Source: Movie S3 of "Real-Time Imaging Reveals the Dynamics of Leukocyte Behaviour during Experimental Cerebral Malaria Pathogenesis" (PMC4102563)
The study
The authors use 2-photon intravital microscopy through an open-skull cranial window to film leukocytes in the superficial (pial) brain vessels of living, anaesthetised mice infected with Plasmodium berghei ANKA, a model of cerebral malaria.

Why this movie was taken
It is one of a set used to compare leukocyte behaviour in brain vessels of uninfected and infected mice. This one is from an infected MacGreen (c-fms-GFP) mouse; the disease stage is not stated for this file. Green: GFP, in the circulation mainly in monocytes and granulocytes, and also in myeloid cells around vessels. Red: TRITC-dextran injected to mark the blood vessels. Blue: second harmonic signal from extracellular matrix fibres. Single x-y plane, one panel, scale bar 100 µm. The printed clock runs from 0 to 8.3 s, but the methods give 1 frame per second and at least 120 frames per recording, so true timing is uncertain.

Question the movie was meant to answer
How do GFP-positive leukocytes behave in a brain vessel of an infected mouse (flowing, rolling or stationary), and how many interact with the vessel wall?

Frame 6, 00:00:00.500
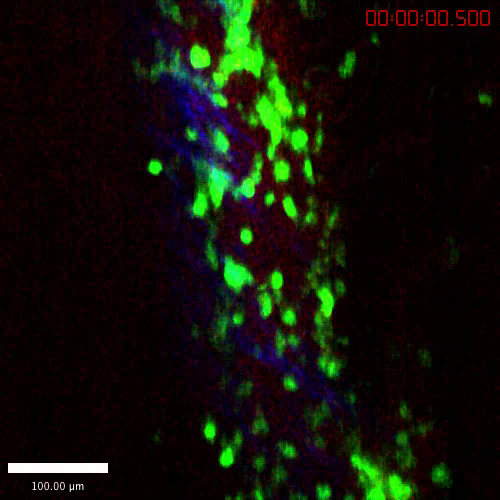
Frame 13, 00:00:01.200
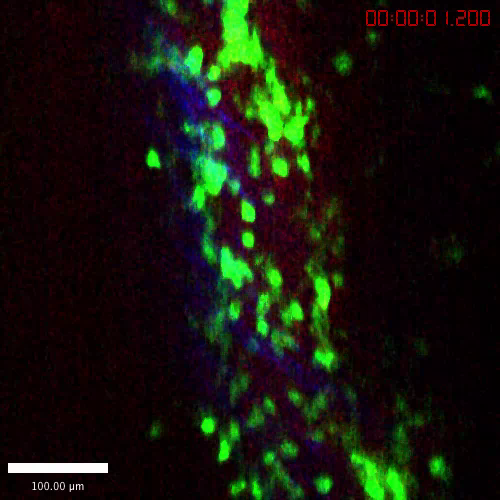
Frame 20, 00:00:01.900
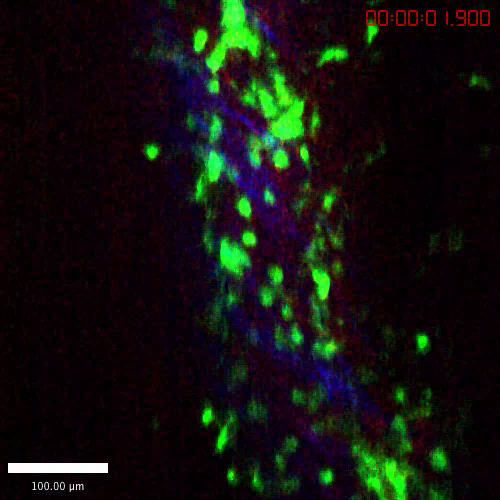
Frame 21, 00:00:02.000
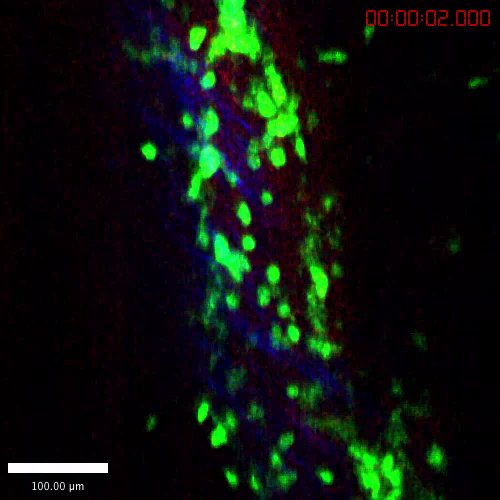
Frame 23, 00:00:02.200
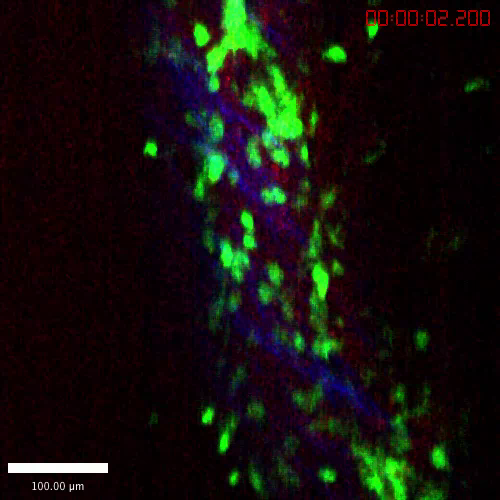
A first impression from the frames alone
Three of the four travellers or newcomers appear in one short wall segment, two of them beside the same held cell. Seen: a GFP-positive cell appears against the downstream side of this held cell by frames 5–6 and leaves. A second appears at the same place in frames 24–27. Between them, another body appears beside the small cell just downstream at frame 23 and rolls off. No upstream approach is visible for any of them. The notes treat these as separate events beside slower cells; their shared location is new. Inference: this could be secondary capture by an adherent leukocyte, an unusually adhesive endothelial patch, or the mouth of a capillary or tributary delivering cells from below. The tributary would explain the missing approach without any capture. Only three independent events exist, because later showings are replays.

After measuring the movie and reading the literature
Three rolling cells first seen below a clump
In one brain vessel of a malaria-infected mouse, three moving immune cells first become visible in a short clear stretch just below a dense clump of stuck cells; where they came from was seen for none of the three, and slow filming through a crowded view is the likeliest reason.

The tests that would settle this, faster frames, a volume recording or an antibody block, cannot be run on this file. No cell was resolved coming out of the clump in any of the three events.

The movie shows one venule with many GFP-positive cells stuck to its wall. A dense clump on the far margin lies directly upstream of one round held cell, with a mostly dark stretch below. The reader noticed three moving cells first showing up there.

They do, 3 of 3. The clip is a 28-frame loop, about 27 independent frames. A body lies against the held cell's downstream side in frame 5 and moves off through frame 10; another appears beside the small cell in frame 23 and travels on; a third sits against the held cell from frame 24 to the loop's end, and is never seen to leave.

My reading, about 60% likely, is that these are ordinary rolling cells whose approach is hidden. Blood flows down the picture, and all three lie in one lane below the clump, which is saturated and ends 10-20 pixels above the held cell. The first cell makes one step of 39 pixels in a frame. The stretch is also easier to see into than the vessel above (59-73% clear against 2-36%).

Several measurements go against it. First sightings lie about 40-60 pixels from the clump edge, while most measured steps are 18 pixels or less, and mean rolling speed in severe venules is only 4.7 um/s. The segment's share of clear area is just 1.6 times its share of the lumen. Brightness hints before two events also occur without events. In movie S10, only 6 of 13 arrivals beside a held cell had an upstream body one frame earlier; some of the other 7 look like misalignment, but at least one is real.

So entry from another depth, or tethering from free flow, keeps 25%. Secondary capture fits 2 of 3 events by position only. A tributary is neither seen nor excluded, because the dextran is dim.

The paper reports rolling and adherent cells, and Figure 2F draws a track beginning close to this spot, without comment. Leukocytes tethering to other leukocytes is described elsewhere, in neutrophils. What is left as new is a shared place for three sightings in one vessel, two of them one frame apart. I score it low.

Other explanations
1. Entry from another depth, or a free-flowing cell slowing onto the wall here (primary tethering): 25%. For: single plane; focus and drift change during the clip; it needs no large hidden step; S10 also has at least one arrival without an approach. Against: nothing specific. Test needed: z-stack or faster frames, not available.
2. Secondary capture by the held cell: 9%. For: 2 of 3 events first appear touching its downstream side. Against: 1 of 3 first appears about 37 px further on beside another cell; 6 of 13 S10 arrivals came rolling from upstream. Test needed: antibody block, not available.
3. Capillary or tributary mouth: 4%. For: explains a missing approach. Against: no side vessel seen here and Figure 2F draws none, but the dextran is too dim to exclude one.
4. Sticky endothelial patch: 2%. Against: 2 of 3 bodies pass on. Three events cannot test it.
5. Noise, loop seam or duplicate frame: under 1%. Bodies persist over several frames and start before the duplicate.

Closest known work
PMC4102563 (source, opened in passages): same movie; rolling and adherent monocytes and their speeds, but not where cells first appear.
PMC5437312 (nearest outside paper opened, in passages): flowing neutrophils tether to rolling neutrophils through L-selectin and PSGL-1 in flow chambers, and secondary tethers may matter more in larger venules in vivo (citing Kunkel 1998 and Eriksson 2001, neither opened). Same: the mechanism the reader proposed. Different: neutrophils, not brain or malaria, and tested by blocking antibody.
PMC8230032 (not opened, abstract only): neutrophil tethers during rolling.
Left as new: only the shared place of three first sightings in one vessel, with no mechanism shown.

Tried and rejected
Held-cell area as a test of a hidden passing cell: it merges with the cluster in many frames and varies without events. First S10 birth map: 90 of 250 frames registered poorly, counts not used. First S10 arrival count, 21 of 24: held cell mis-located (median area nan), discarded and replaced by a check, whose 182 usable frames gave 6 of 13. Landmark tracking in a check failed with an error. The birth list in a check includes flickering edges, so no clustering p-value was computed. My earlier statement that the 39 px step is enough to cross the gap was too generous: the gap is 10-20 px, but the first sightings lie about 40-60 px from the clump edge, so the best explanation was lowered from 75% to 60%.

